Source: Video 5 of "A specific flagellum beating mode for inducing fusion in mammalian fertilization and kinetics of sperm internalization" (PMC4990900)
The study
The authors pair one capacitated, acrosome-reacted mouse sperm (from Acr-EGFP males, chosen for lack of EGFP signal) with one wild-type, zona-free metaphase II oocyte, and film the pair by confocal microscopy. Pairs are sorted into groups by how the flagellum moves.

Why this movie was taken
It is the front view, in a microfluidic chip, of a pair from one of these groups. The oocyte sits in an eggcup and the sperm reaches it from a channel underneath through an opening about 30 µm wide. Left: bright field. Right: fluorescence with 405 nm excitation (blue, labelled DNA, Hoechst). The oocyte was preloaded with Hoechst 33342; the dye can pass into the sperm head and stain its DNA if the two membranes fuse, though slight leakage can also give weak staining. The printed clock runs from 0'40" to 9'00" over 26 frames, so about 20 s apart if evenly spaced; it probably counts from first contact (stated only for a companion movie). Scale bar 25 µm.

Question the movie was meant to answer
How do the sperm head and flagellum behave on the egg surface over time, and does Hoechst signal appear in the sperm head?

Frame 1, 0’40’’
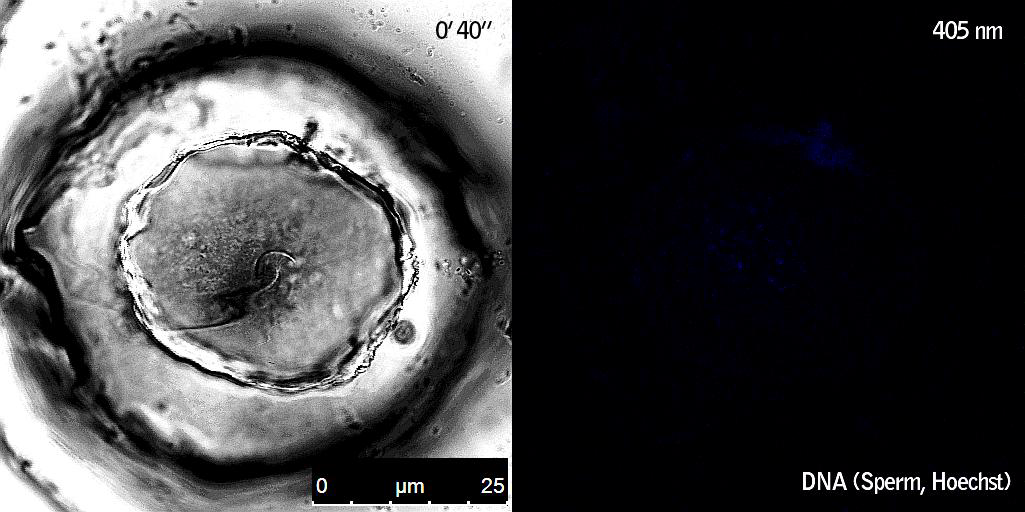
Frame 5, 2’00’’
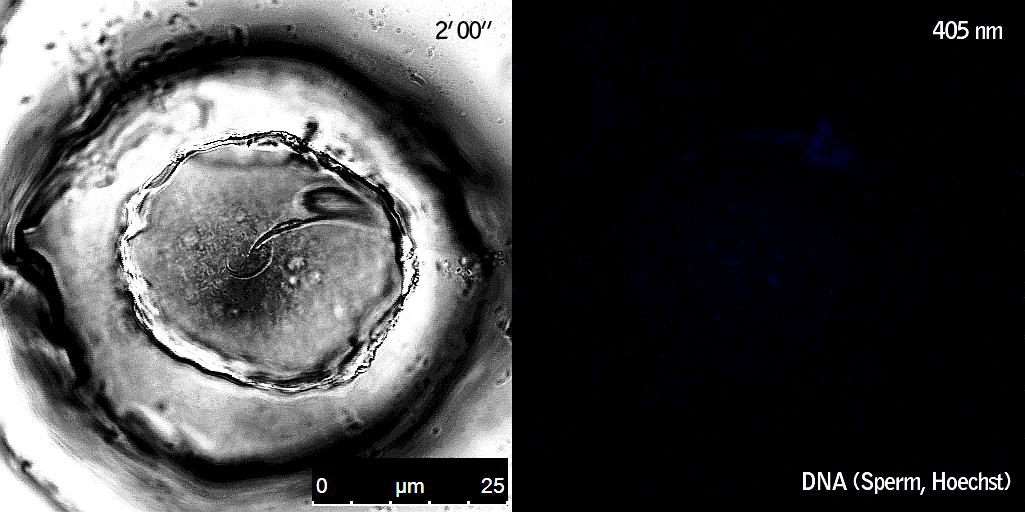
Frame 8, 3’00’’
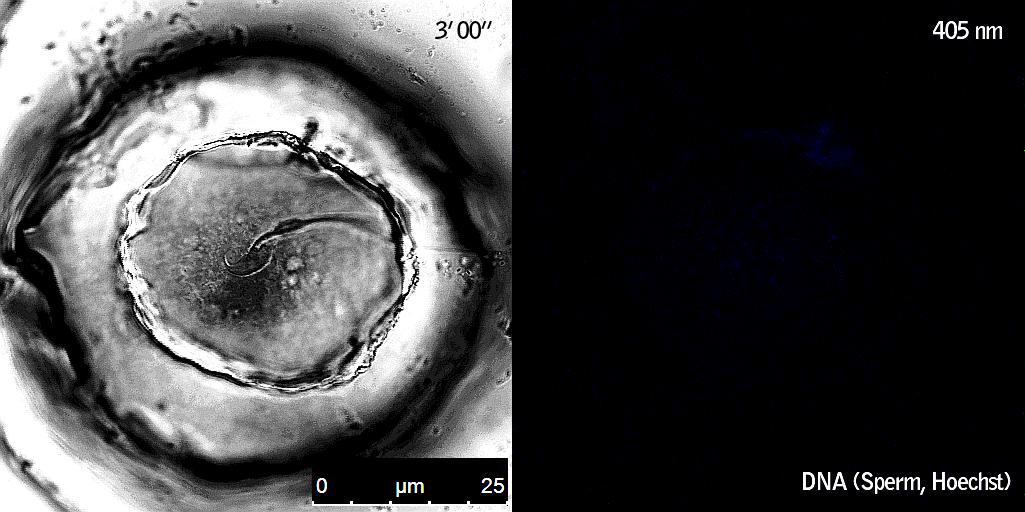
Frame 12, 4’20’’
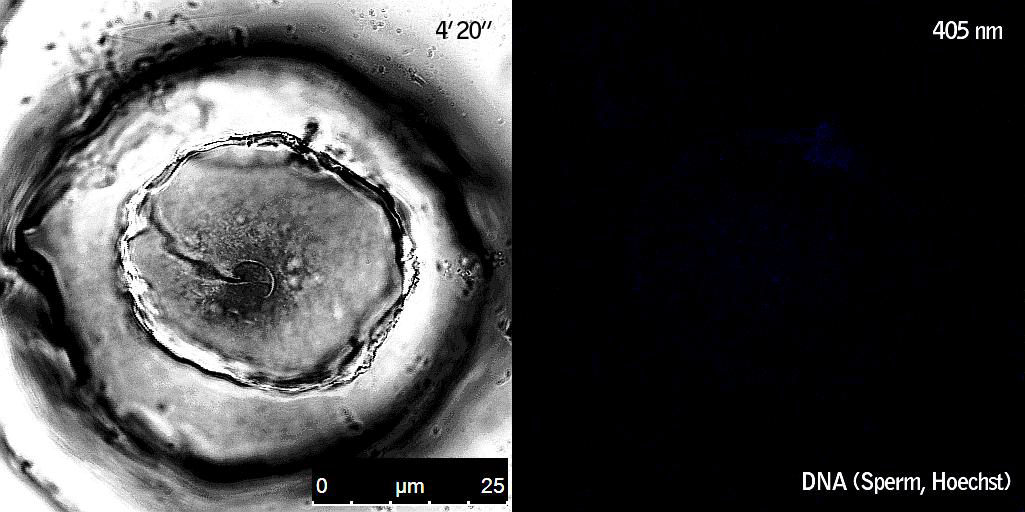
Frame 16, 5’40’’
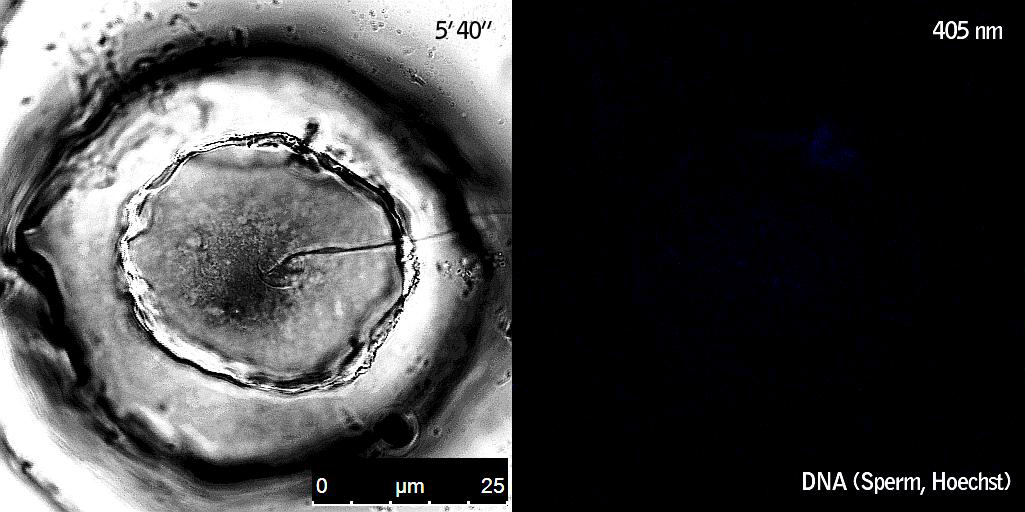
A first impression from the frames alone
The proximal flagellum is nearly always curved to the same side, apparently away from the hook. Seen: traced outward from the neck, the first clear bend turns the same way (clockwise in this view) in most curved frames. It is clearest at 2'40", 3'00", 3'20"-4'00", 5'00", 5'40", 6'20"-7'00", 7'40" and 8'00". The flagellum is nearly straight at 4'40", 6'00" and 7'20", and 2'20" may show a slight opposite bend. If the free end of the curved head outline is the hook tip, these are anti-hook bends. Other mouse work links pro-hook and anti-hook bends to different calcium sources. Inference: the attached sperm may hold one strongly asymmetric waveform while the whole cell swings both ways. A one-sided bend should favour turning in one direction, yet the large swings appear to reverse, so something outside the axoneme (rim, contact) may set the direction. The notes describe bends but never their sign.

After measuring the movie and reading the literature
Egg-attached sperm tail base bends one way
In one mouse sperm stuck to an egg, the first few micrometres of tail curved away from the hooked side of the head in 16 of 19 readable images, a bias already reported for mouse sperm held by the head on glass.

What cannot be tested comes first. This is one sperm, photographed about every 20 s while its tail whips about once a second. No swing is followed, so the direction of motion, the cause of the bend and any calcium source are out of reach. None of the four other movies gives a test.

What is seen: a mouse sperm head is a flat hook, and here its tip and the neck are clear enough to tell the two sides apart in 19 images. Over the first ~5 µm the tail turns away from the hook by more than 10° in 16 of 19, toward it in 1, and is near straight in 2. Hand-guided traces and a search given only the neck and a rough direction agree on this tally, with means of 28° and 26°, and the search recovered synthetic curves of both signs. They disagree on size in frames 11 and 21, and starting points were chosen by eye. Only 10 images exceed twice their own tracing error. Frame 3 is a clear exception, and in frames 9-11 the next bend is reversed, so the rule holds only near the neck. An earlier trace gave mixed signs because it often started inside the head. The movie's last three frames are copies of frames 18, 19 and 21.

Two artefacts could mimic a bend. Each image probably takes up to two seconds to scan (inferred), and some tails look broken. But of 9 images where the measured piece spans few rows, 7 bend away and none toward the hook. The rim could push the tail; the sign is the same with the tail pointing right, up or left, but no rim-free view exists.

The likeliest explanation is ordinary. The nearest paper I opened reports that, in mouse sperm held by the head on glass, the average tail is concave away from the hook in the midpiece and toward it further out in most samples. Another ties the one-sided beat to the cheek facing the surface. The source paper describes the whiplash swing and head pivot; Figs 2, 4, 5, 6 and 8, the supplement and the text read give no bend sign.

What is left as new is small: the known bias in one sperm attached to an egg. Whether its sign survives a reversal of the swing, and whether fusing sperm differ, needs fast front-view recordings of several cells.

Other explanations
1. Scan distortion as the main cause, ~0.1. Ten slices per about 20 s implies up to ~2 s per image (inference from a check and the clock), so rows may be recorded at different beat phases. For: broken or doubled tails in frames 2, 5, 19, 22. Against: 7 of 9 few-row images keep the bend. It may distort the S in frames 9-11. Line rate is not given in the Methods read.
2. Rim contact or viscous drag as the main cause, ~0.15. For: the visible tail reaches the rim; no image without a rim is available. Against: same sign with the tail right, up and left, beginning within 5 µm of the neck. Not tested directly.
3. Fixed kink at the neck rather than an asymmetric beat, ~0.3 as a component of the built-in curvature. Against a rigid kink: turn ranges from -33° to +84°. Not excluded.
4. Calcium-store hyperactivation particular to non-fusing sperm, ~0.1; no test here.
5. Hook misread, <0.05: the outline agrees with the contour in Fig. 6b and Video 4 and the hook sketch in Fig. 8.

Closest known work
Nearest: PMC8159377 (opened), tethered mouse sperm. The time-averaged shape is concave anti-hook in the midpiece and pro-hook in the principal piece in most of its five wild-type and five knockout samples; it calls net asymmetry well known and cites Woolley 2003 for neck bending. Same: species, sign, place, later reversal, head held. Differs: glass instead of egg, high-speed traces, many beats. Left as new: only that the same sign is seen in one acrosome-reacted sperm attached to an egg.
PMC4354980 (opened): the cheek facing the surface sets waveform bias and spin direction of tethered mouse sperm; some do not spin. Differs: one-way spin, not a back-and-forth swing.
PMC12894720 (opened at passages): erratic beating causes abrupt head rotations tangential to the egg membrane and failure to fuse; no bend sign in those passages.
PMC10879342 (opened at passages): nothing on hook direction.
Links of pro-hook and anti-hook bends to calcium sources are from memory; the searches did not find them, so they are only a lead.

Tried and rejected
First automatic trace: rejected because many starts lay inside the head. Frames 24-26: dropped as copies. Frames 1, 2, 19, 22: dropped as blurred or broken. Videos 1-3 as comparison: dropped, head seen edge-on or hook unresolved. A check failed on a syntax error. The search method in a check was checked on synthetic curves of both signs and zero before use of its tally.

